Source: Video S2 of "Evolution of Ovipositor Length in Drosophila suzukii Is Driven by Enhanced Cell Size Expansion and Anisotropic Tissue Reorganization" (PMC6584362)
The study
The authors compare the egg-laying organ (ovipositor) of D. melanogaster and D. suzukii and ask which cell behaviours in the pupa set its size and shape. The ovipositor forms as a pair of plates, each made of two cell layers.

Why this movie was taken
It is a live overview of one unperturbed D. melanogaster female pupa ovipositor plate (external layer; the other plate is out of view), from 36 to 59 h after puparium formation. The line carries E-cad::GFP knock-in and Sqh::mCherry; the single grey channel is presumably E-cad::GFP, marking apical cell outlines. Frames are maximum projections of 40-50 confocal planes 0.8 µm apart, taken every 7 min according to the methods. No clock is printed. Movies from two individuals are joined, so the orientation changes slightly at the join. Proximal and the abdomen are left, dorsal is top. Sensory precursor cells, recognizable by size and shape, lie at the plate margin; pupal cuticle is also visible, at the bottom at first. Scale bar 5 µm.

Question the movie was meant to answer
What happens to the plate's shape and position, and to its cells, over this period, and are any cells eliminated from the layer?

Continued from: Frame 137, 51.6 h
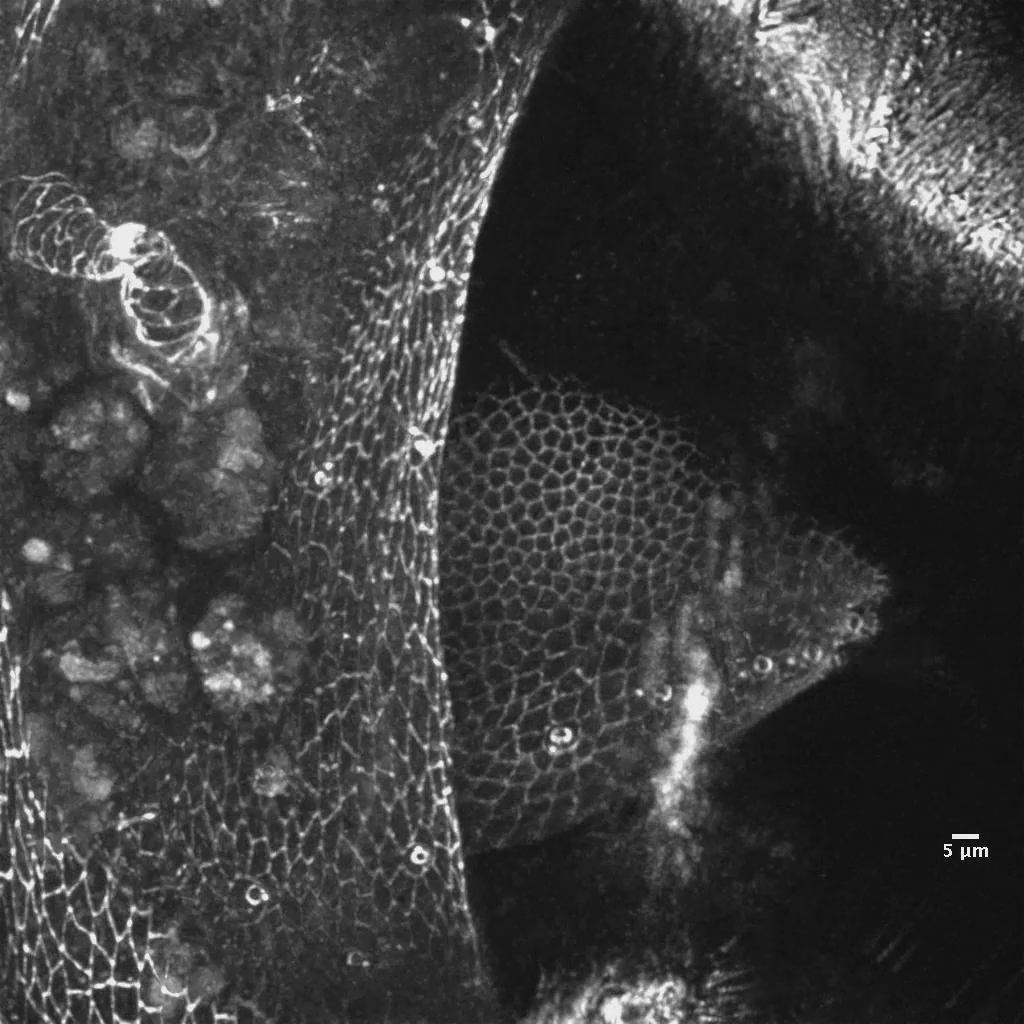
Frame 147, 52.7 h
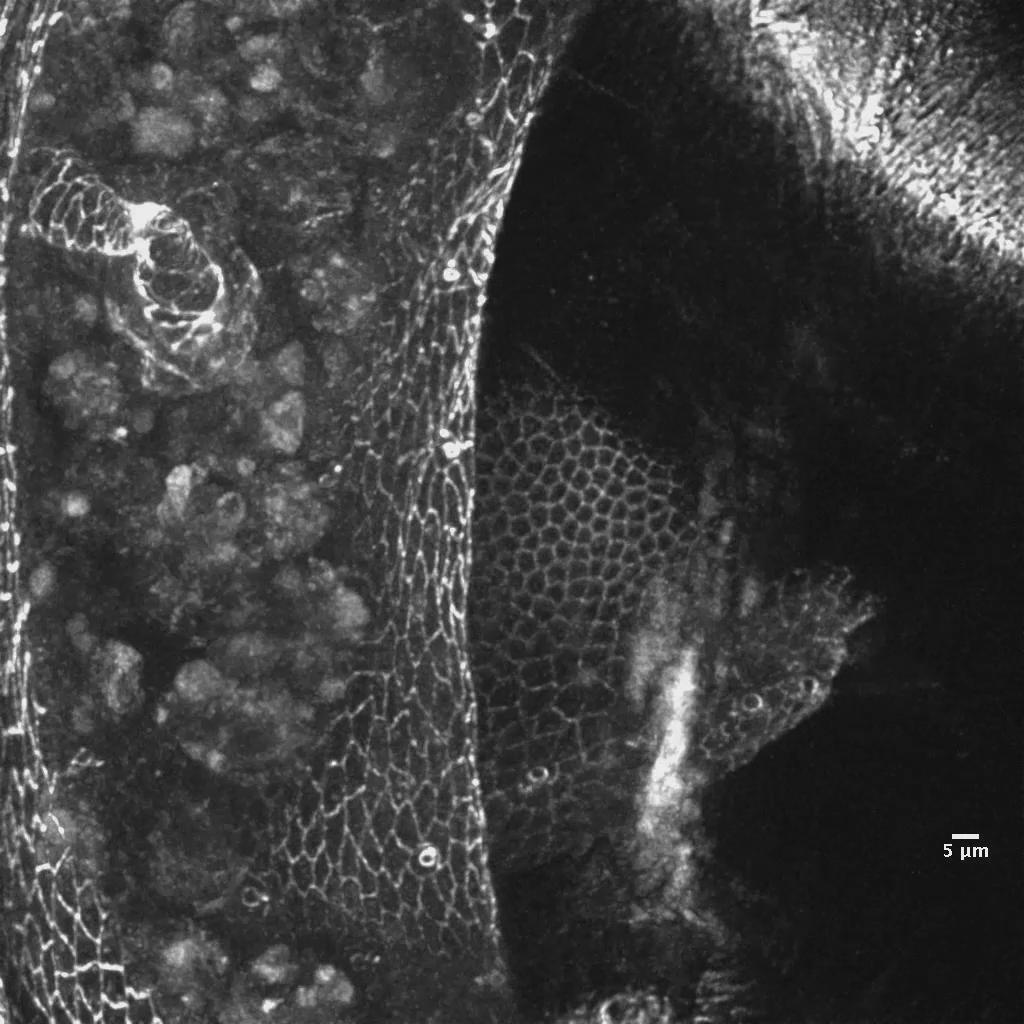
The abdomen keeps advancing over the plate, whose apices go on expanding. The abdominal edge gains about 5-6 µm near the plate but less dorsally, while the plate's tip retreats only 2-3 µm. Behind this edge, the E-cad mesh shrinks to a narrow strip and a mid-lateral sensory organ fades in place. More granular bodies show through where junctions vanish, without neighbouring cells converging. The abdominal wall has therefore probably bulged above the imaged stack, which fits a push from inside better than cell death. The bodies reshuffle within minutes, as expected of loose cells, perhaps dissociated fat body.

The plate continues to roll ventrally, more slowly: its sensory organs move about 7 µm while the proximal dorsal margin barely shifts. Distally both margins drop, by up to about 6-7 µm, so the tip region also swings or bends ventrally. Organ spacing changes little, so the row does not clearly lengthen, yet the plate's resolved cells gain about another 20% in apical area (roughly 12 to 15 µm²). The sheet is thus still spreading by cells broadening.

The haze broadens and shifts slightly, and the cells still move differently from it. Visible plate junctions remain sealed, with no convincing elimination or division.

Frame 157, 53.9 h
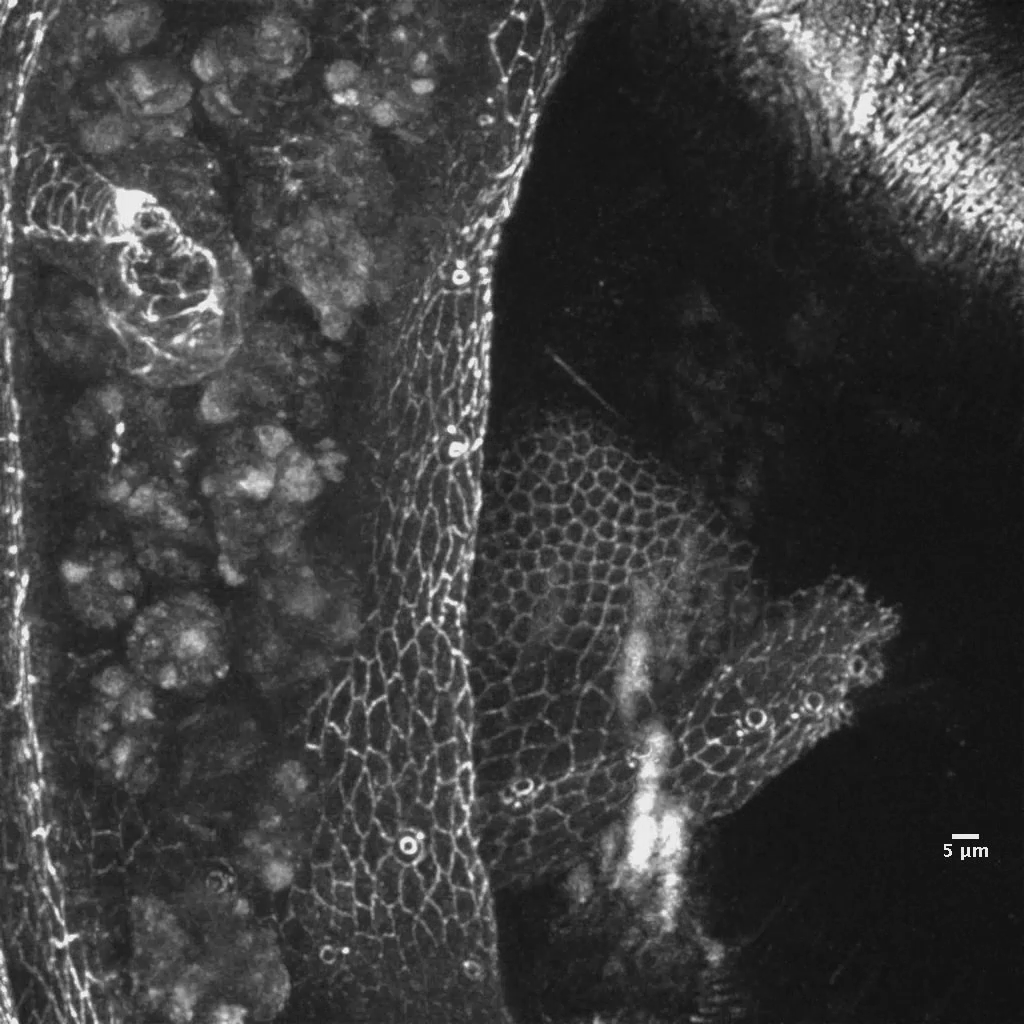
The plate's withdrawal stalls, and its exposed part now lengthens slightly. Its tip gradually extends 4-5 µm distally while the most proximal visible organ slips about 3 µm the other way, so that span grows from about 71 to 76 µm. Organ spacing widens in the middle (about 42 to 45 µm across one intervening organ) but hardly near the tip. Broader apices are now resolved around the ventral organs, which suggests stretching or apical flattening, although continued ventral rolling and unbending may contribute; the dorsal margin drops about 6 µm, the organs only 2-3 µm.

The abdominal edge also nearly stops, advancing at most 2 µm. Ventrally, its sensory organs move 4-7 µm proximally, and intact mesh and organs become visible again, supporting the view that missing junctions had left the stack rather than died. The granular bodies keep reshuffling beneath, consistent with loose internal cells.

The haze shifts ventrally and uncovers an intact organ and sealed junctions. I see no convincing elimination or division in the visible plate.

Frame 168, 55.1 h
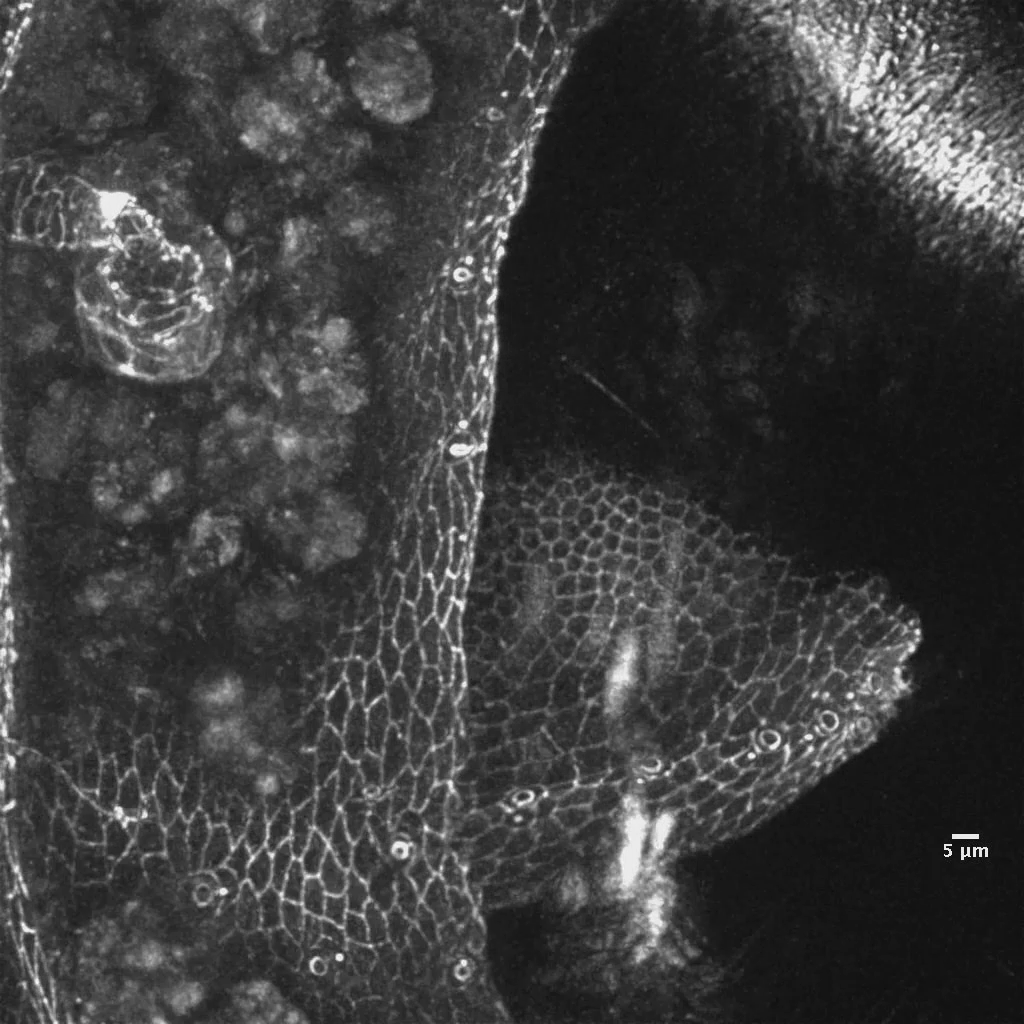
The plate's exposed sheet is opening out a crease: the dorsal notch that set the tip off from the dome fills in gradually, and broad, sealed apices now run continuously between them. The proximal dorsal margin drops about 9-10 µm while the ventral sensory organs drop only 2-3.5 µm, so the sheet is also still rolling. Its tip extends another 4 µm, but the visible organ row lengthens by only about 2 µm, mostly proximally. Unfolding and rolling therefore probably explain much of the apparent broadening at 53.9 h, with modest real stretching possible.

The abdomen no longer advances: its edge holds still beside the dome and retreats 2-3 µm ventrally. More of its ventral mesh returns intact, again pointing to wall height rather than cell loss. Beneath it, the granular bodies keep reshuffling around an E-cad-rich tube and bulb that stays coherent, probably a tracheal or other epithelial duct.

I see no convincing elimination or division in the plate.

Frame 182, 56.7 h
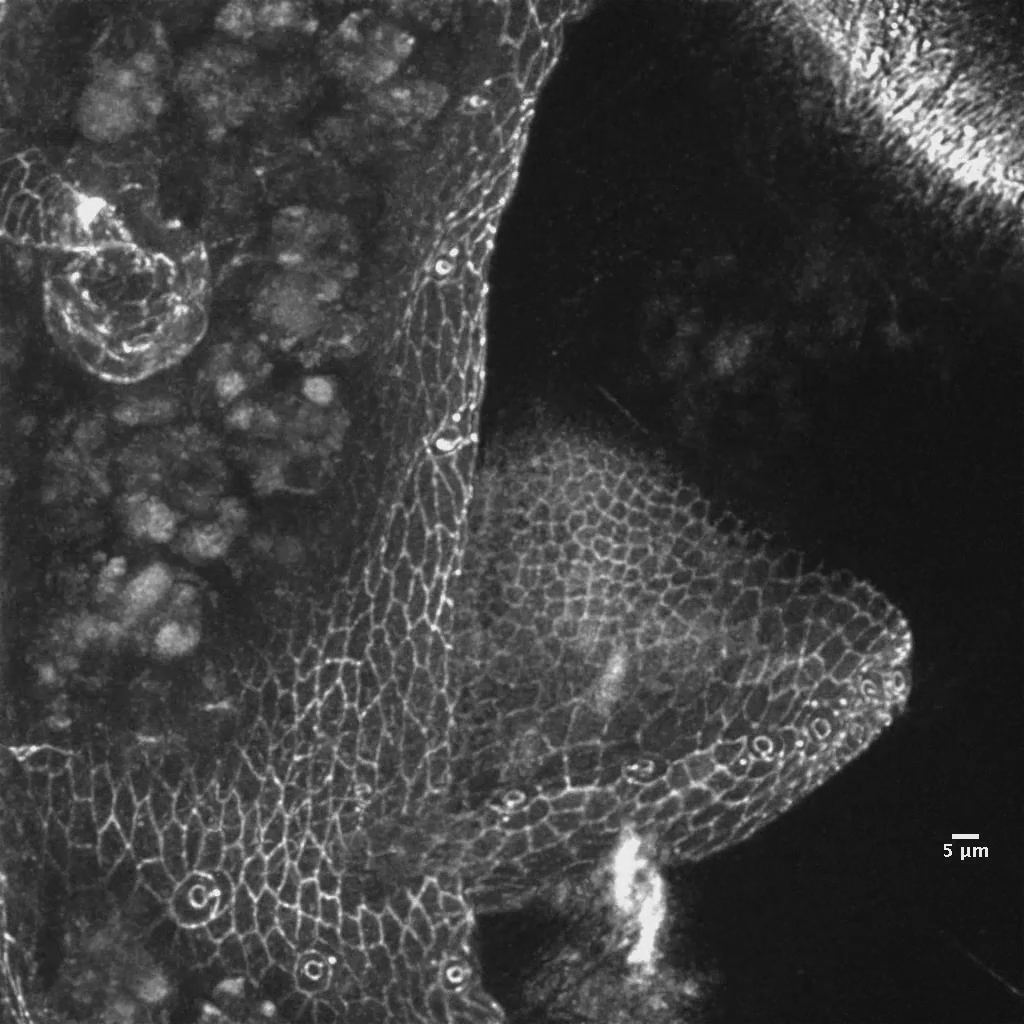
The plate's lengthening stops and its dorsal dome swells or unrolls. The proximal dorsal margin gradually rises about 7-9 µm while the ventral sensory organs shift only 1-2 µm, so the earlier ventral roll has partly reversed. Small, tightly packed dome apices come into view under a grainy glow, probably as the curved sheet nears the edge of the stack. The tip rounds off and retreats about 2 µm, presenting more ring organs on its distal face. Spacing along the main organ row is unchanged, so I see no further stretching and more evidence that turning and unfolding change the outline.

The abdominal edge retreats 2-3 µm beside the dome. Just ventral to it, one abdominal sensory organ fades as the mesh there sinks into a blurred crease. Its neighbours do not close in, so it has probably folded out of view. The tube and bulb drift 4-5 µm proximally as one coherent piece among reshuffling bodies.

The plate's resolved junctions stay sealed, with no convincing elimination or division, though the dome's glow limits that judgement.

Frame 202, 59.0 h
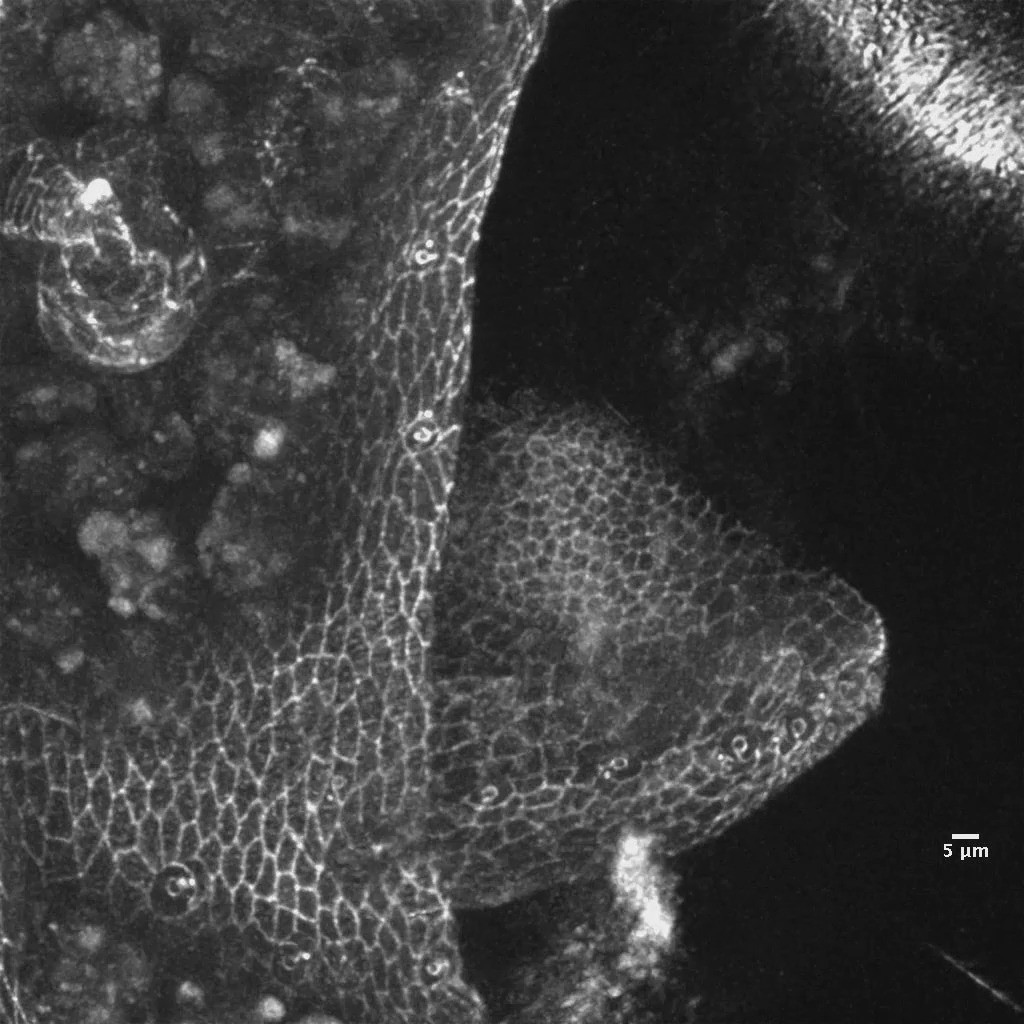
The plate and abdominal wall now retreat proximally together, at a slow, steady pace of about 2 µm per hour. The tip, the plate's main sensory organs and the abdominal organs beside the dome all move about 4-5 µm, and the ventral abdominal organs about 3-4 µm. The fixed cuticle and haze argue against whole-pupa drift. Exposed length and organ spacing do not change, so the earlier telescoping and stretching have ended.

The plate's surface relief still changes. The dome stays raised and grainy, the mesh blurs between it and the organ row, and a bright ridge appears just proximal to the tip. Neighbouring cells do not converge on the blurred zone, so the sheet has probably buckled out of focus there rather than lost cells.

More abdominal mesh is resolved deeper behind the edge, again suggesting a change in wall height. The duct-like tube and bulb shift 3-4 µm dorsally, independently of the wall, among reshuffling bodies.

I see no convincing elimination or division in the plate, though the blurred zone cannot be judged.

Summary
The ovipositor plate is a sealed epithelium whose cells change apical size more than they rearrange; myosin activity was not visible here. In the first pupa, the blunt plate, about 110 µm long, withdrew toward the abdomen without lengthening (36-44 h), part of that being drift shared with the cuticle. Inside this constant outline the apices grew from about 7.5 to 9 µm² by 41.6 h and then held. From about 44 to 48 h the plate slid proximally and dorsally at roughly 15-18 µm/h, and its external sheet contracted: the same cells lost about 30% of their apical area after 45.0 h, keeping their shape and neighbours. The ventral cuticle often kept pace, but the force source stayed hidden.

The second pupa begins at 48.1 h after a blank frame, so shape differences across the join are not growth. Here the tapered plate was covered by the abdomen, first by sliding beneath it and then mainly by abdominal advance (48-53 h). Meanwhile its followed apices roughly doubled, from about 7-8 to about 15 µm², and sensory organs separated mostly before 51 h. Apical size then levelled off. Slight further lengthening, unfolding and rolling followed (53-55 h), then dome swelling or unrolling (55-57 h). By 59 h plate and abdomen were retreating together at about 2 µm/h.

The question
The movie answers partly. Position is clear: the plate withdraws toward the abdomen (36.0-47.9 h) and becomes partly covered by it (48.1-52.7 h). Shape is less certain: a blunt lobe at 36.0 h contrasts with a tapered, pointed plate at 59.0 h, but individual, tilt and overlap all differ. The cells expand (36-41.6 h), contract (45-48 h) and, in the second pupa, expand strongly (48-53 h). These are projected areas, but cells keep their shapes while changing size, so tilt alone does not explain them. In another movie of this study, a tracked patch of a third D. melanogaster plate also grows by about 40% between 36 and 44 h, with neighbour exchanges marked. Exchange occurs here too, as beside a sensory organ near 40 h, but was rare among the cells I could follow. I found no convincing elimination: cells that seemed to vanish in tracking proved on inspection to persist or to lie where junctions were too blurred to judge, whereas shrinking cells added artificially to the early frames were detected. I saw no convincing division by eye. Sensory organs disappeared by passing under the abdomen or round margins, and patches by leaving focus. Isolated eliminations in hidden, blurred or untracked regions cannot be excluded.

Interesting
First, the fast slide near 44-48 h coincides with contraction of the sheet (46.3, 47.9 h), although the ventral margin keeps its organ spacing. The contraction may be active apical narrowing, cells growing taller, or release of a stretch; it is well supported but was filmed in one pupa. Follow Sqh and cell height in more pupae, and cut the proximal attachment by laser.

Second, apices nearly double in the second pupa (48.1-52.7 h), and at 59.0 h they are broad and often proximodistally elongated around the ventral organs but smaller on the dome. In fly wings and legs, cells flatten from columnar to cuboidal as the limb elongates [PMC6035286]; the same may happen here, but cell height was not seen. Segment the cells on the curved surface and measure their height.

Third, haze moves independently of the cells, and fine threads lie beyond the tip at 45.0 h. They may be apical matrix or cuticle, possibly tethering the plate. I am fairly confident they are extracellular, but tethering is a guess. Image tagged Dumpy, check autofluorescence in unlabelled pupae, and cut the threads.

